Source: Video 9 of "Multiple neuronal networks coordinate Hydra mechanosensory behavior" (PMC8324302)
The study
The authors hold Hydra vulgaris in a microfluidic chamber about 110 µm tall, press on the body with a small air-driven valve, and image calcium in neurons or muscle cells. They compare whole animals with animals from which body regions have been cut away.

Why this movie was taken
It shows a 'headless' animal (label: 'Without Hypostome'). The upper third or so, with hypostome and tentacles, was cut off, and animals were filmed 6-12 h later. Neurons express GCaMP6s (green, brighter when calcium rises). Widefield, 4x objective, about 16 frames per s; playback about 100x. Dashed white circle: valve (400 µm across). Dashed blue circle: peduncle region measured for the blue trace below. Gray trace: stimulus protocol, each vertical line one press (label: 20 psi; 1 s on, 30 s off). Protocol: about 20 min without stimulation, 60 min with, 20 min without. The pale vertical bar marks the current time on the traces. No scale bar or clock.

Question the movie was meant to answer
Without the head, what is the calcium activity of the peduncle neurons before, during and after repeated pressing on the body?

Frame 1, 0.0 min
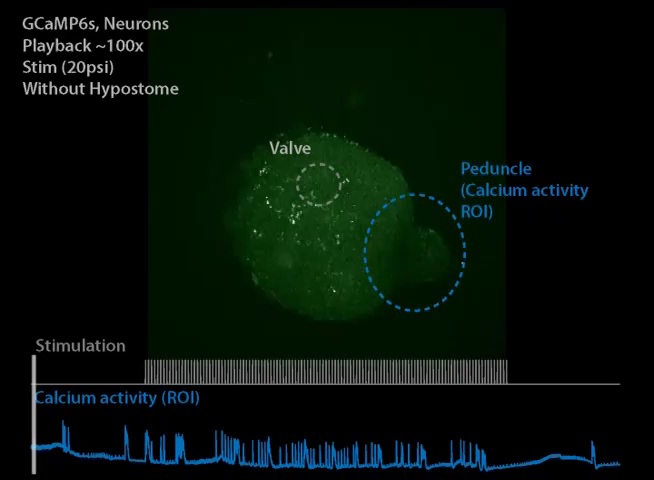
This Hydra is a two-layered tube of epithelial muscle cells threaded by a diffuse nerve net. In intact animals, neurons are denser near the mouth and in the peduncle, the stalk above the foot. From other work, contraction-burst neurons fire together through the body and peduncle, and each volley drives the ectodermal muscle that shortens the body. Here the hypostome and tentacles are gone, so the experiment asks whether the remaining net can still turn a press on the body column into peduncle firing, and how much it fires unprompted.

No press has been delivered yet, and the peduncle neurons appear to be between volleys: the stalk is a dim stub beside the broad body, and the trace at the time bar is without a spike, though its baseline is somewhat raised. Scattered bright cells in the body column are probably neurons with high calcium or strong GCaMP6s expression, which one frame cannot separate. The broad, rounded body suggests partial shortening, but flattening in the chamber and loss of the upper third contribute. The measured region also includes the body margin, so slow baseline changes may reflect tissue moving through it, whereas sharp spikes are better candidates for synchronous firing.

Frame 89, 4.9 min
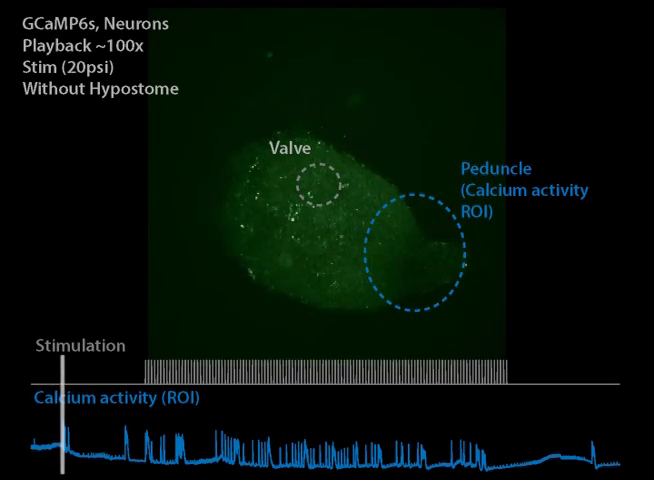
Without a press, the headless animal slowly relaxes and lengthens: over about five minutes the broad body tapers toward the foot end and the stalk stretches to the far edge of the measured region. This supports the earlier reading that it began partly shortened. In intact Hydra, elongation between contraction bursts goes with quiet contraction-burst neurons and activity in the separate rhythmic-potential circuits; endodermal circular muscle can then narrow and lengthen the tube. This animal is probably doing the same, though passive recoil could contribute.

The peduncle neurons show no obvious synchronous flash in these frames, and the stalk stays dim. The trace's slight baseline rise is therefore probably partly body tissue sliding into the region. Several body cells stay bright throughout, which favours strong reporter expression or sustained calcium over brief volleys. The time bar now meets the first sharp spikes, but at this stage it runs roughly half a minute ahead of the plotted trace, so this frame still belongs to the quiet, elongated phase and shows no volley yet.

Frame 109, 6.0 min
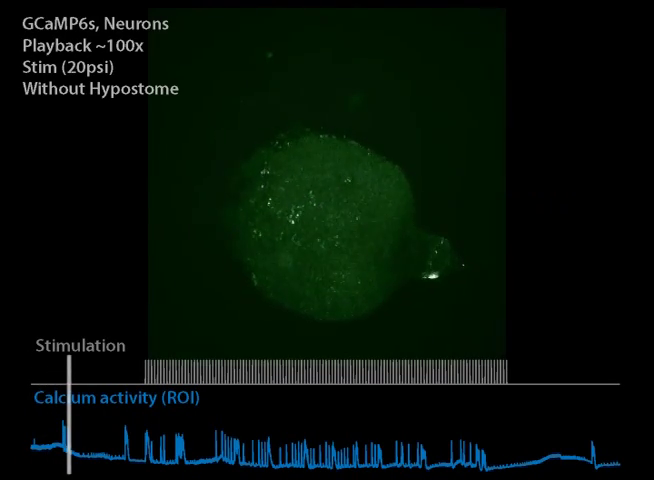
The headless animal fires a spontaneous contraction burst, with no press delivered. The stalk stays dim and the body tapered for the first half-minute. Peduncle neurons then light up in a band across the stalk just above the foot, flare much brighter, and mostly dim again within about half a minute, matching the sharp spikes on the trace. This confirms that the remaining net can start a volley without the head.

The body has already pulled into a ball when the band is only moderately bright, so earlier pulses in the burst probably drove the ectodermal muscle to shorten. The foot tip barely moves, as if anchored. One cluster at the stalk's edge stays bright, perhaps from slower calcium clearance or cells stacked edge-on.

The bright body cells do not flare with the peduncle, so they are probably outside this circuit or simply strong expressers. The baseline falls after the burst, probably in part because contraction pulls body tissue out of the measured region.

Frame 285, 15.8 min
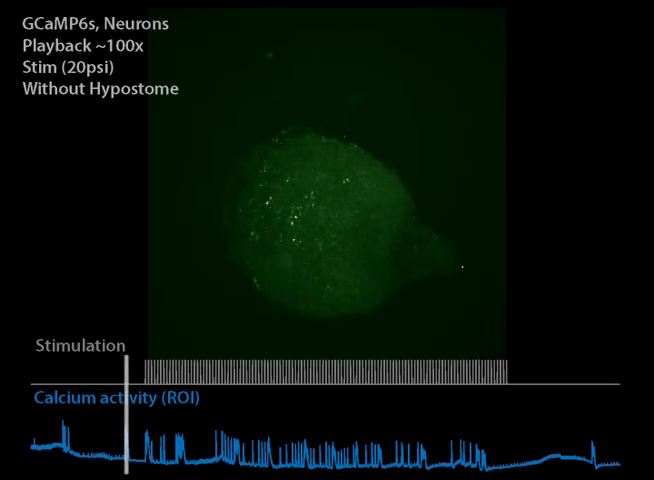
The headless animal finishes its contraction burst, then stays quiet for about nine minutes and slowly relaxes. The burst is not over when the stalk band dims: a weaker pulse lights part of the stalk and a cluster at its base around 6.4-6.7 minutes, and the balled body widens a little further. At 6.7 minutes scattered body-column cells brighten together and mostly dim within about fifteen seconds, so some body cells join, late in the burst.

After that the peduncle neurons show no synchronous flash. The stalk is still dim in this last frame; the time bar touches the next cluster of spikes only because it runs ahead of the plotted trace. With contraction-burst drive apparently silent, the ball draws out into a cone toward the foot over about five minutes and then changes little, far more slowly than it shortened. The ectodermal muscle is probably losing tension while endodermal muscle or passive recoil restores length, and the foot stays nearly fixed.

The bright cluster at the stalk's edge is gone by about 1.6 minutes after the burst's peak, which favours lingering calcium over fixed bright expression. The baseline drifts down even as body tissue re-enters the stalk side, and the whole body's glow falls too, so bleaching or lower resting calcium may contribute.

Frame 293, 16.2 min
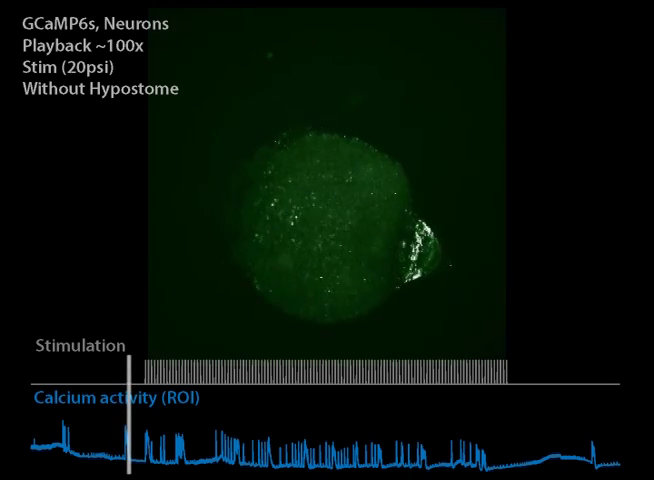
The headless animal fires a second spontaneous contraction burst, about ten minutes after the first and still before any press. Between neighbouring frames, within roughly ten seconds, the dim peduncle neurons light up together in a dense band just above the foot, and the cone-shaped body pulls back into a ball. This shows the volley that the last note knew only from the trace, and it strengthens the case that the remaining net can start bursts without the head.

The band is still bright, if slightly weaker, some 15-20 seconds later, probably because repeated volleys add up faster than calcium falls and GCaMP6s decays. The stalk shortens to a stub and the foot end is drawn somewhat toward the body, so the foot is less fixed than I described.

More small bright points also appear across the body column. I had placed the body's brightest cells outside this circuit, but some other body neurons may join the burst, although contraction could also crowd cells together or bring them into focus.

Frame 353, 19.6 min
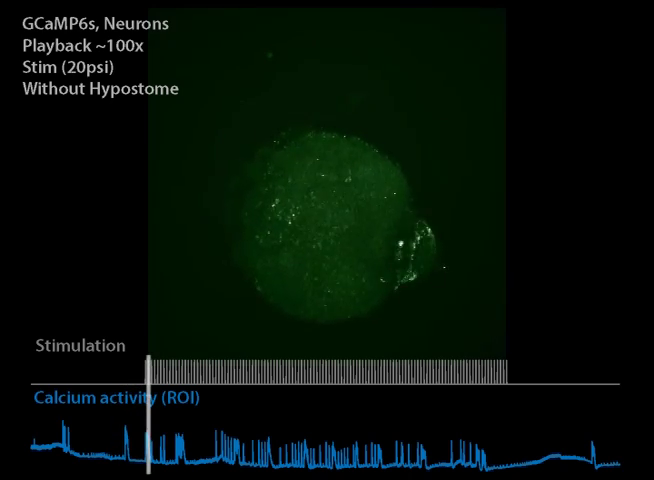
The peduncle neurons fire again just as the first presses arrive, about three minutes after the last spontaneous burst instead of about ten. They dim within half a minute of that burst and stay dark until the time bar reaches the start of stimulation. They then light up across the stalk, alongside a new trace spike. The timing suggests that the press triggered the volley without the head, probably through mechanically sensitive cells in the body column exciting the contraction-burst network. A spontaneous volley falling here by chance remains possible, so repeated matches to presses are needed.

The band is patchier and weaker than in the previous burst, perhaps because fewer neurons are active or because the frame catches calcium rising or falling. The body had barely relaxed from its ball shape, so the ectodermal muscle had little shortening left to show; the foot end draws in only slightly. The brightest body cells stay lit through the dark interval, again separating them from the peduncle volleys.

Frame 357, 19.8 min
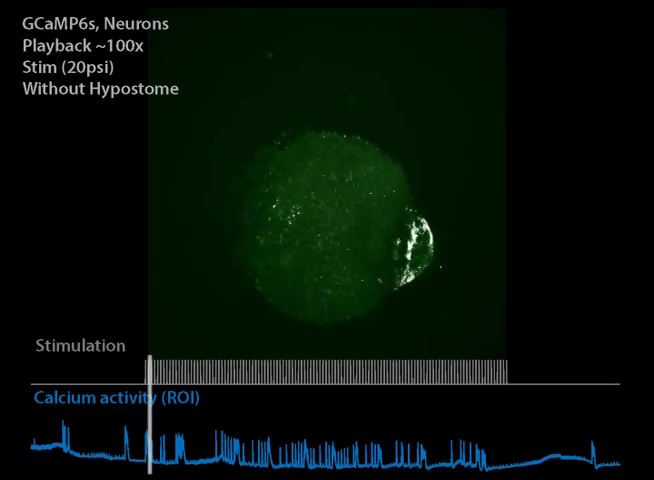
The peduncle neurons are firing in a strong volley during the first presses. Within about ten seconds, their patchy glow becomes a continuous bright band across the stalk and along its outer edge. The weak band I described was therefore probably calcium still climbing or a lull between pulses, rather than a volley with fewer neurons. GCaMP6s rises and decays slowly, so closely spaced pulses could add up to this brightness. Presses come about 31 seconds apart, so this rise need not have its own press; one press may have set off several pulses.

The ectodermal muscle shows little further shortening: the foot end draws in slightly on an already balled body. One cluster where the stalk meets the body dims while the band brightens, perhaps because its cells fire at another time or tilt out of focus. The body cells do not flare, which weakens my suggestion that additional body neurons visibly join the bursts.

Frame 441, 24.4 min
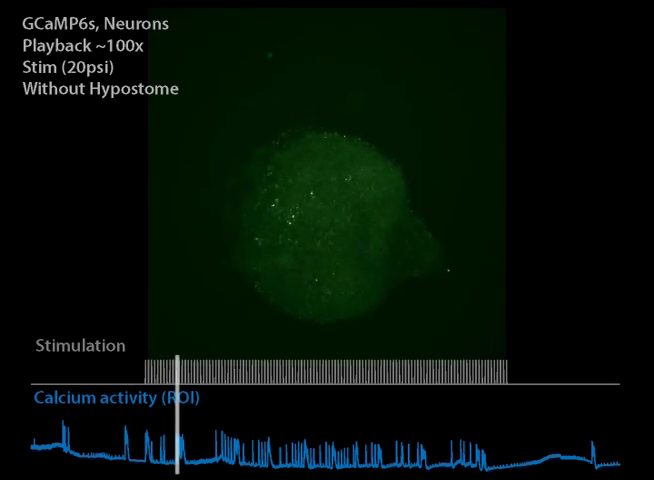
The headless animal does not turn most of these presses into peduncle volleys. The opening burst fades within about half a minute. About nine presses fall in this interval, yet the trace then shows only three isolated spikes, near 20.5, 22.1 and 22.7 minutes. Counting presses every 31 seconds from the first at 19.5 minutes, each spike falls close to a press, the last two to successive ones. At 22.7 minutes, about three seconds after a press is due, the peduncle neurons glow faintly across the stalk, far weaker than in the burst, which fits a single brief volley with too few pulses for calcium to accumulate. The remaining net therefore probably responds to touch, but only occasionally.

For the rest of the interval the stalk stays dim and the ball begins to draw out into a cone toward the foot although presses continue. The ectodermal muscle is therefore probably losing tension because contraction-burst drive is absent, and the presses alone do not hold the body short. The time bar reaches another cluster before the stalk lights because it leads the plotted trace slightly.

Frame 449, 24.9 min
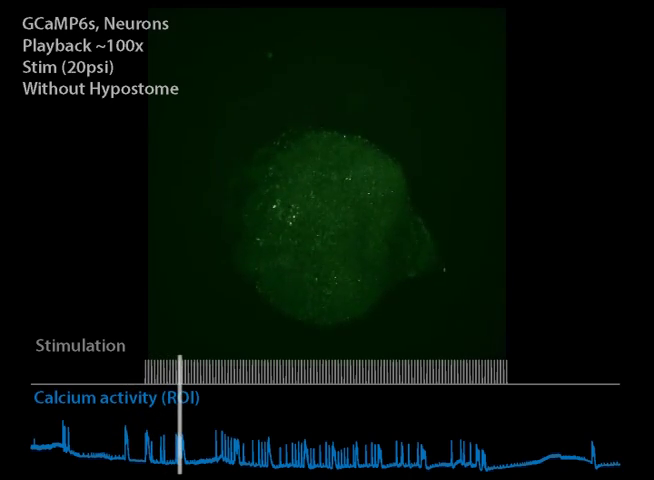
The headless animal fires another strong peduncle volley during the pressing period, but this one is probably not press-triggered. The dim peduncle neurons light up together in a dense band across the stalk just above the foot, then are almost dark again within roughly ten seconds. The band is already at full strength at 24.7 minutes, when the next press is only just due; the previous press came almost half a minute earlier, and the stalk was still dark well after it. A spontaneous burst like the two before stimulation is the likelier explanation, so such bursts can apparently arise between presses as well.

The cone draws back into a ball with a short stub, a modest shortening that probably reflects a pulse of ectodermal muscle contraction, and the stub stays after the neurons dim because muscle relaxes more slowly. I earlier tied such brightness to summed pulses, but this short flash suggests that one volley, or a few close together, can suffice. The trace cluster continues past the time bar, so this may be a lull within a burst. More small body points appear afterward, without a flare matching the peduncle's.

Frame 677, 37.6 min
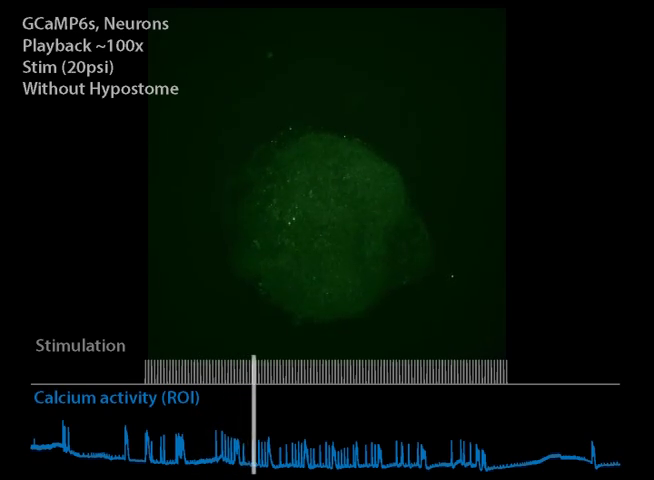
The headless animal ends its burst, ignores presses for five minutes, then switches to firing peduncle volleys after many of them. The stalk flares again between 25.1 and 26.0 minutes. About ten presses then pass without a sharp spike, and the body slowly extends into a cone. From about 31.5 minutes flashes recur, many roughly half a minute apart. Counting from the first press, the isolated flashes at 31.6, 33.1, 33.6 and 36.2 minutes all come within about six seconds after a press is due. A spontaneous pacemaker would have to share the phase as well as the period, so presses probably trigger these volleys; the early misses suggest that excitability varies.

A longer burst runs from 34.7 to about 35.5 minutes, pulling the stalk in to a short cap with a bright strip at its junction with the body, which rounds up. Near its end many body-column cells brighten together, then dim while the body stays rounded, so crowding alone fits poorly. As at 6.7 minutes, body cells join late in a long burst; the isolated flashes show no such flare. In other work the foot circuit fires before the body circuit at burst onset [PMC8144215], though only by seconds, and these cells are unidentified. The peduncle is dark at 37.6 minutes, after two unanswered presses.

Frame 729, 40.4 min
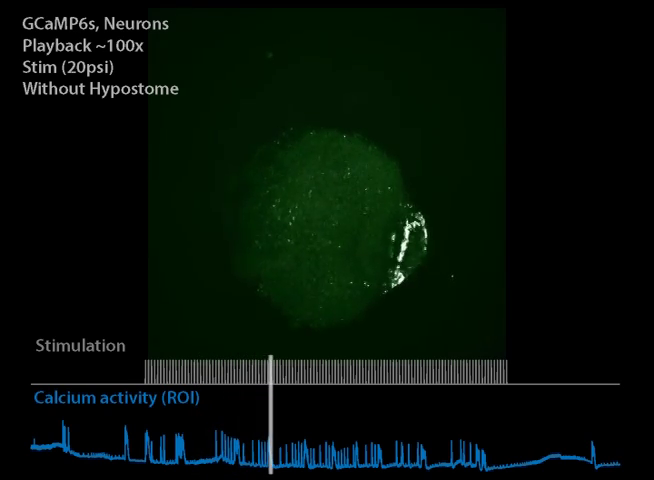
The headless animal now fires peduncle volleys at nearly the pace of the presses. About six presses fall in this interval, and the trace shows five or so sharp spikes, most 30-35 seconds apart. The stalk flashes at 37.8, 39.3 and 39.8 minutes, each time within about six seconds after a press is due. This repeated timing strengthens the case that presses drive contraction-burst neurons without the head, since a spontaneous rhythm would have to stay locked to the valve.

The stalk is dark or only faintly lit between these flashes; even the strong one at 39.8 minutes is gone by 40.0, so each volley is brief and its calcium signal fades before the next. By 40.4 minutes, about ten seconds after a press, peduncle neurons blaze along the stalk-body junction and foot margin.

More cells in the body column and beside the stalk brighten too, again suggesting that some body neurons join. The animal stays balled instead of drawing into a cone, probably because repeated volleys renew ectodermal muscle tension before it relaxes.

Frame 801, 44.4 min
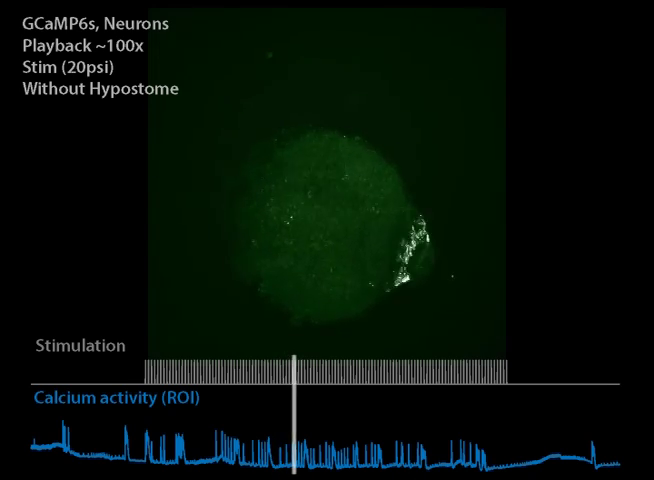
The headless animal's peduncle neurons first fall silent, then answer roughly every second press. The flare fades within about 40 seconds, and the trace stays flat for about a minute and a half while three presses pass. About three spikes follow, roughly a minute apart, each close to an alternate press. The silence probably reflects reduced excitability after the stronger burst.

At 44.4 minutes the press itself is visible, because tissue under the valve darkens as it bears down, and the stalk is already alight in that frame. This volley therefore probably began within about a second of the press, fast enough for direct excitation through the remaining net without the head. The valve is also down at 41.3 and 42.9 minutes, and the stalk is dark then and about ten seconds later, so those presses apparently fail. Each volley is brief: the stalk glows at 42.4, is dark by 43.1 and lights up strongly at 44.4. The animal stays balled with the stub only slightly longer, so sparse volleys probably suffice to keep ectodermal muscle tension up.

Body-column cells flare at about 40.7 minutes, as the peduncle is already fading, and some are still bright at 41.1; few brighten at 44.4. Body cells therefore probably join late in bursts and not in isolated volleys.

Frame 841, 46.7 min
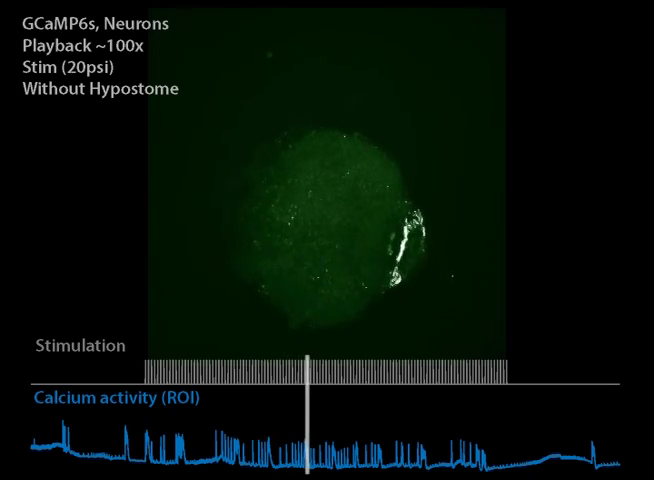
The headless animal's peduncle neurons return to brief volleys at close to the press rate. Between about four presses, the trace shows several sharp spikes roughly half a minute apart, so the every-second-press pattern was short-lived. The stalk is bright at 44.4, 45.6 and 46.7 minutes and dark or faint between them. This looks like a slower cycle, but sparse sampling of volleys about half a minute apart could produce it. The three flashes fall during a press and about four and eight seconds after later ones, which again favours presses triggering volleys without the head over a pacemaker that merely has a similar period.

The last flash is stronger and more continuous than at 45.6, perhaps because it was caught nearer its peak or combines several pulses. The foot margin draws in slightly and the animal stays balled, as expected if each volley renews ectodermal muscle tension. The brightest body cells change little, so few body neurons visibly join.

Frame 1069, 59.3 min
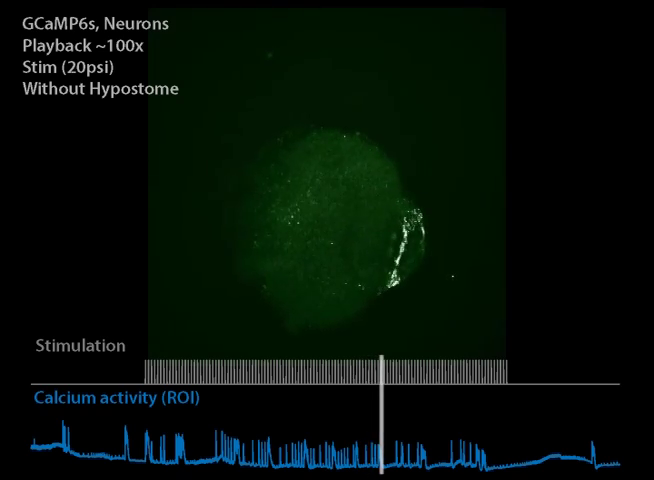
The headless animal keeps turning many presses into brief peduncle volleys for another twelve minutes, with longer bursts among them. About 24 presses fall here, against roughly 15 sharp spikes. Isolated flashes at 50.2, 53.3, 54.9 and 58.0 minutes all come within about four seconds after a press is due, and the stalk is dark again about ten seconds later, so the remaining net probably answers most presses and skips some. After some 75 presses its firing is still far more frequent than during the first ten minutes of stimulation, which argues against simple habituation.

Brighter volleys lasting half a minute or so start at about 51.3, 55.3 and 59.1 minutes, four minutes or so apart. The one at 55.3 begins almost half a minute after the last press, so not every burst needs a press; an internal burst rhythm probably continues beneath the press-driven volleys. The stub bulges slightly during quiet moments and draws in with the bursts, while the body stays balled; recurrent volleys probably renew ectodermal muscle tension before a cone can form.

A few body cells near the stalk base brighten with the strong flashes. The brightest body cells stay visible but much dimmer than at the start, probably through bleaching. A small nub of tissue now protrudes from the flank; the movie does not show what it is.

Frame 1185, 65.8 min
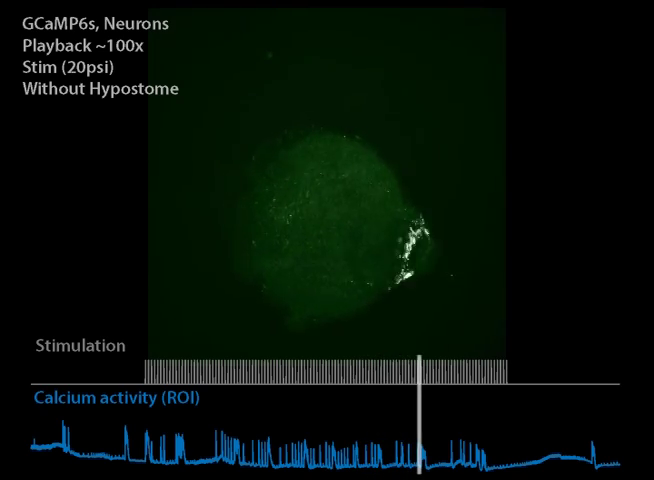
The headless animal's peduncle neurons end a burst, pause, and then answer only every second or third press. Against roughly 12-13 presses, the trace shows over two minutes without a spike, then volleys near 62.2, 63.2, 64.2 and 65.8 minutes, spaced by two or three press intervals. At 64.2 and 65.8 minutes the stalk is brightly lit within about two seconds after a press is due. The volleys therefore probably are press responses, but the net misses most presses here. Its excitability is not steady; it probably waxes and wanes, with the pause following a strong burst, or a slower internal rhythm sets when presses can succeed.

The stalk is dark or only faintly lit between these volleys, so each one is brief. During the sparse firing the stub bulges into a shallow cone, consistent with ectodermal muscle losing tension, and at 65.8 minutes it has not yet shortened.

A few cells at the stalk base light up with the strong flashes and not between them, so they probably belong to the same circuit. The brightest body cells do not flare.

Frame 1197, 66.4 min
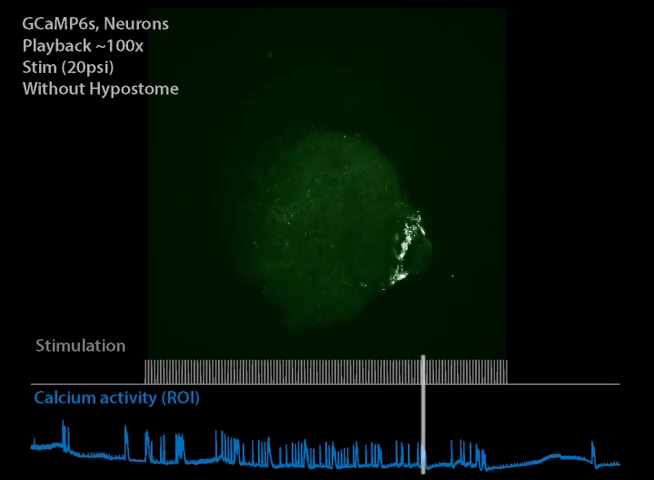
The headless animal's peduncle neurons fire two separate volleys about half a minute apart, one per press. The band across the stalk-body junction goes almost dark within roughly ten seconds, stays dark, then lights up again in nearly the same pattern. The flash at 65.8 minutes was therefore a discrete volley, with calcium clearing before the next. The first follows its press by about a second and the second is seen about ten seconds after the following press, so two successive presses probably succeeded after a stretch in which only every second or third did. The second volley may also be opening a longer burst, since the trace cluster continues slightly past the time bar.

The repeated pattern, including a few cells at the stalk base, suggests that the same neurons are recruited each time. The foot margin ends slightly closer to the body, consistent with the second volley renewing ectodermal muscle tension before the stub can lengthen. The brightest body cells show no matching flare.

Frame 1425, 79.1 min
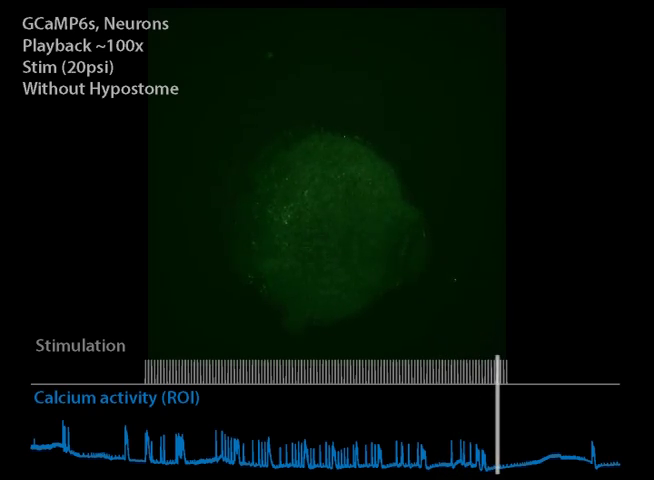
The headless animal's peduncle neurons finish a burst, go quiet for over four minutes, fire a loose series of volleys, then fall silent again, all while pressing continues. About 25 presses fall here. The burst lasts until about 67.1 minutes and pulls the body into a tight ball; about eight presses then go unanswered. The flashes that follow at 71.6, 73.1, 73.6 and 74.7 minutes all come within about five seconds of a press, and at 73.6 the valve is visibly down while the stalk is alight. The valve is also down at 72.0 and 75.1 minutes without a flash then or about ten seconds later. Presses therefore trigger volleys, but only in some windows, which favours slow swings in excitability, or an internal burst rhythm that gates them.

During the silence the stub lengthens into a cone, longest near 72.8 minutes despite a lone volley before it, so I overstated how well sparse volleys hold ectodermal muscle tension. Longer bursts at 75.8-76.2 and around 76.9-77.1 minutes round the body again, with cells at the stalk base lit in nearly the earlier pattern, which suggests a stable circuit. By 79.1 the neurons are dark and further presses fail, but the body remains balled, as muscle relaxes more slowly.

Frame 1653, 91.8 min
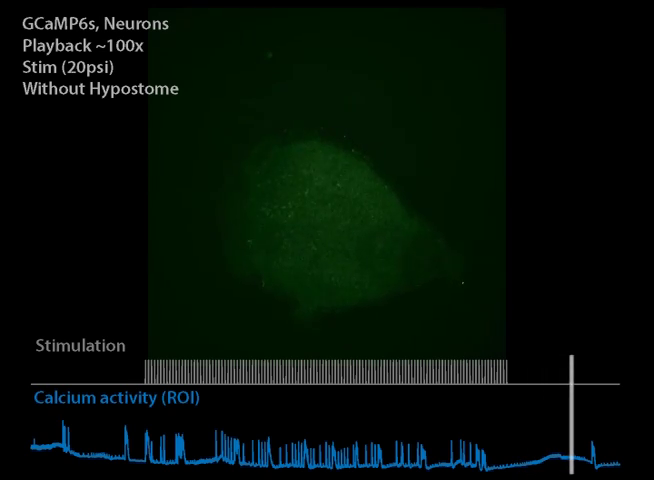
The headless animal's peduncle neurons stay silent as pressing ends, and the animal slowly relaxes. The last few presses evoke no spike, and the stimulus stops at about 80.8 minutes; the trace then stays free of sharp spikes for eleven more minutes and the stalk remains dark. Silence on this scale resembles the ten-minute gap before stimulation, supporting the idea that presses raised the firing rate without the head. It began near 77 minutes, however, before pressing ended, so a slow swing in excitability also contributes.

Without volleys, the ectodermal muscle probably loses tension: the ball draws out into a cone toward the foot, mostly by about 88-90 minutes, then changes little. The baseline rises and levels off alongside this lengthening, so tissue entering the measured region again looks a likely cause, despite my earlier doubt.

The brightest body cells are now faint. They have dimmed steadily along with the whole body since the first minutes, so bleaching is the likeliest cause, and the small further loss here says little about their calcium.

